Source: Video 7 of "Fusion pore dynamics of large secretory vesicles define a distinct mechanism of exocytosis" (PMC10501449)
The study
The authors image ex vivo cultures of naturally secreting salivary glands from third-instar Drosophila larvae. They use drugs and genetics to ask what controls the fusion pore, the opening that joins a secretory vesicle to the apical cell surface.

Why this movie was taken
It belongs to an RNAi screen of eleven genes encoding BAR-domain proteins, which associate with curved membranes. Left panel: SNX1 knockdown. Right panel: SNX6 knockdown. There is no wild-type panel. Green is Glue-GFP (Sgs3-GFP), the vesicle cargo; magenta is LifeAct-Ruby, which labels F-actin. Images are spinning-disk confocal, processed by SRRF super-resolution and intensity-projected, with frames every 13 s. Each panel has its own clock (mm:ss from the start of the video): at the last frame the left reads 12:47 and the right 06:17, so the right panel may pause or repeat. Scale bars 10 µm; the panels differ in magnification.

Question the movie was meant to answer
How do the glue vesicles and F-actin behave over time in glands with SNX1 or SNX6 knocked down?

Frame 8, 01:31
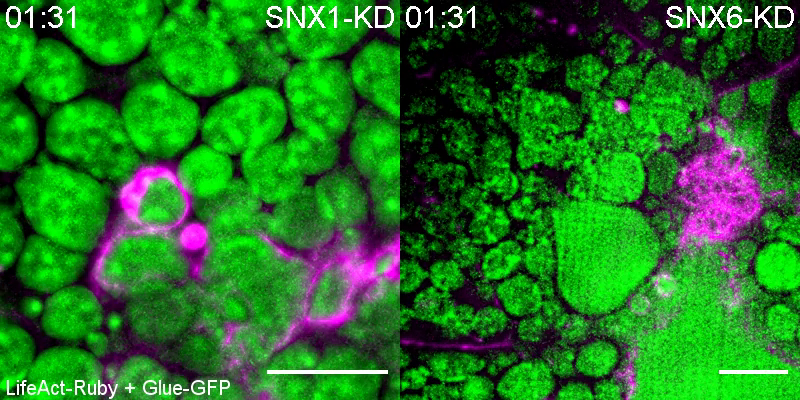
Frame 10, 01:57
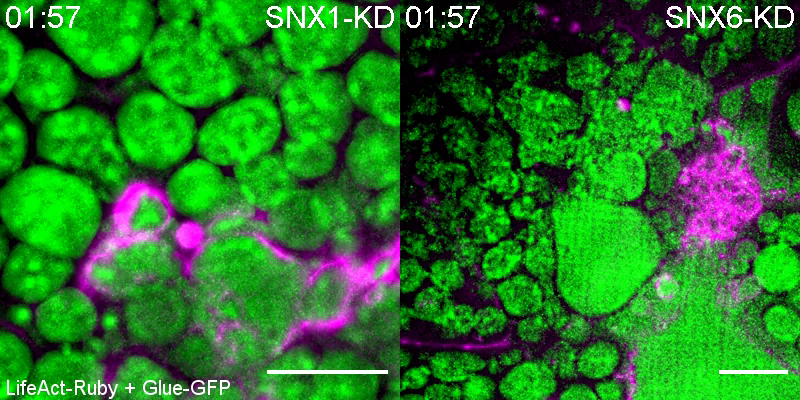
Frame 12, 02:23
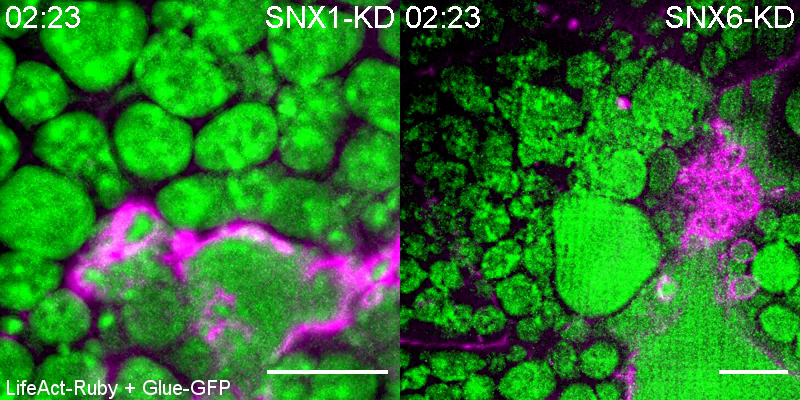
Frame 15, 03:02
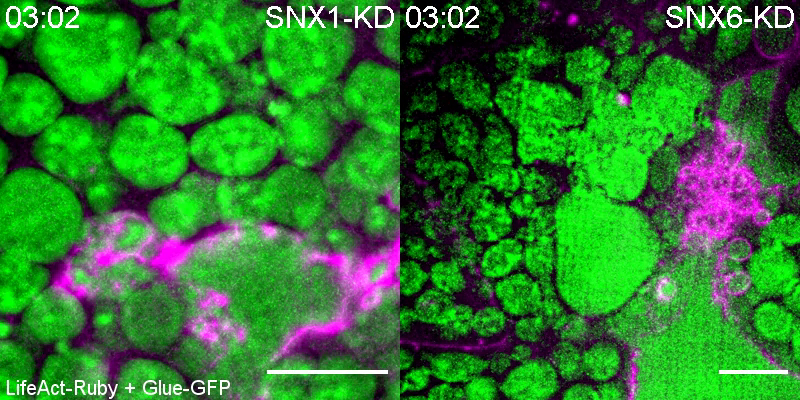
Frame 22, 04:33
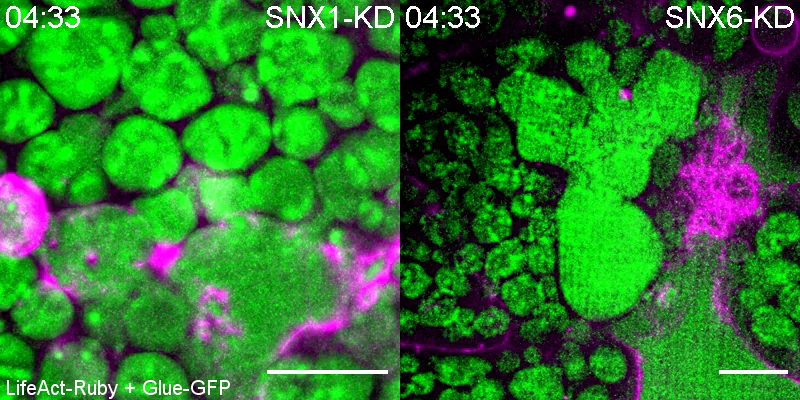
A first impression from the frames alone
Glue compartments brighten, even out and join one after another, without an actin coat. The frames show the ~15 µm smooth compartment brighten first. Its seam with the compartment above then fills in (mostly by 03:41), the mottled compartments above brighten and even out, and from 05:51 an elongated body brightens from the end nearest them. No LifeAct coat appears in over four minutes. Established: in wild type, swelling, brightening and evening mark pore opening, a coat normally follows, and vesicles can enlarge by merging when actin is blocked. Inference: this may be compound exocytosis through one narrow pore in which the membrane identity needed for coating is not passed on, or homotypic/endosomal merging inside the cell with loss of acidity. The ordered, outward spread argues against a uniform focal shift.

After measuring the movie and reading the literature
Glue vesicles merge in series without visible actin
In one fly salivary gland depleted of SNX6, several neighbouring glue vesicles merge into one large blob with no visible actin shell; the paper shows this same cell and already calls it compound exocytosis.

What this movie cannot show comes first. It is one SNX6-knockdown gland with one cluster, no control panel, no membrane label and no tracer in the lumen. Whether the cluster opens to the lumen, why it lacks a coat, and whether SNX6 loss is the cause are all untested.

What is seen is glue compartments joining. A smooth compartment about 15 µm across, already smooth at frame 1, lies beside the lumen. The dark seam above it fills on the left at frames 12-16 and on the right by frame 26. Of eight contacts probed, three end filled and one partly; one was already mostly filled at the start. The large compartment's left edge begins to open only at frames 25-30, when the neighbour there brightens abruptly. Pairs of unfused vesicles do not change: 2 of 54 were bright across at the start and 3 of 48 at the end, and none of 32 unfused vesicles lost half its texture. The upper left compartment and the elongated body did.

Several measurements go against the first reading. The large compartment's early brightening vanishes when normalised to the field. The elongated body does light up, nearer half first, but its contact with the cluster ends at 0.38, so joining is not shown there. The small upper compartment does not become more even. Focus and gain also change: the lumen dims and bottom-cell vesicles become more textured. Drift therefore remains a minor rival.

No LifeAct ring appears in four of four boundary sectors measured, while vesicles in both panels show clear rings. The boundary beside the bright apical actin could not be judged. A bare interval is not unique: one wild-type kiss-and-run vesicle is uncoated at 03:28 and coated by 04:48.

No path from the blob to the lumen is resolved, and the blob keeps its cargo. A pore out of plane could be missed. Fusion inside the cell stays open, since retromer loss fills enlarged endosomes with glue.

The authors title this movie as compound exocytosis, mark this cell's successive fusions in Fig. S3B, draw it as an uncoated branched blob, and score SNX6 for it in Fig. 4A. Their Fig. 8 model leaves it out. Earlier work in this gland found that F-actin drugs cause compound fusion. The reader's main idea is thus published with these same frames. What I add is measurement, and the caution that the lumen link is not visible here. Dextran in the lumen with a Rab7 marker would decide that.

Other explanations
(a) Merging inside the cell (homotypic or endosomal), no lumen link: a version of serial fusion, about 35% for this cluster. For: no pore seen, cargo retained; retromer Vps26 mutants hold glue in enlarged misshapen Rab7 endosomes, and Snx6 is a retromer-associated nexin. Against: the authors' classification; their quantified events were checked across planes, but SNX6 is not among those plotted. No Rab7 or pH probe.
(b) Focus drift or overlap in a projection: about 15-20% as main cause. For: the lumen dims, LifeAct background rises, the magenta spot fades, bottom-cell vesicles lose evenness (median CV 0.17->0.56), one contact falls back to 0.38. Against: changes are local and staggered, and unfused pairs do not fill. A drifting fixed sample, the deciding control, is unavailable.
(c) SRRF or display scaling: about 5% as main cause; accounts for the frame-13 step and much of the early brightening, not local seam filling.
(d) PIP2/Rho identity not passed on: untested, no probe.
(e) Damaged tissue: not excluded; other vesicles in the panel carry coats.

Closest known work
PMC10501449 (source, opened): same cell, same events, same interpretation. Left as new: only seam, texture and LifeAct measurements and the note that no pore is resolved; no new biology.
PMC4686765 (Tran 2015, opened): nearest other paper; in the same gland latrunculin A or cytochalasin D makes fused vesicles expand and undergo compound fusion, not seen in untreated glands or on Arp2, Arp3 or WASp knockdown; drug, not SNX6 RNAi.
PMC7847263 (opened): Vps26 loss gives enlarged Rab7 endosomes holding glue; supports the intracellular rival; no serial fusion described in the passages read.
PMC11588341 (opened): Sec15 overexpression gives homotypic fusion and granules up to 20 µm; different gene.
PMC10038153 (opened by keyword only, no match). PMC5681557 (mast cells; abstract only, not opened).

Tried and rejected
Connected area by threshold leaks into lumen or jumps with gain; the large compartment's own area leaks in frames 8-18, so no swelling is claimed. Raw brightening as a sign of pore opening: rejected. Lasting luminal pore: none found, without a positive control. First control-seam script crashed after the left field; rerun complete. Fixed-line seams fail where a partner is much dimmer (ratios above 1) and for moving contacts. Coat search was validated on coated vesicles and extended from 1 to 4 sectors.

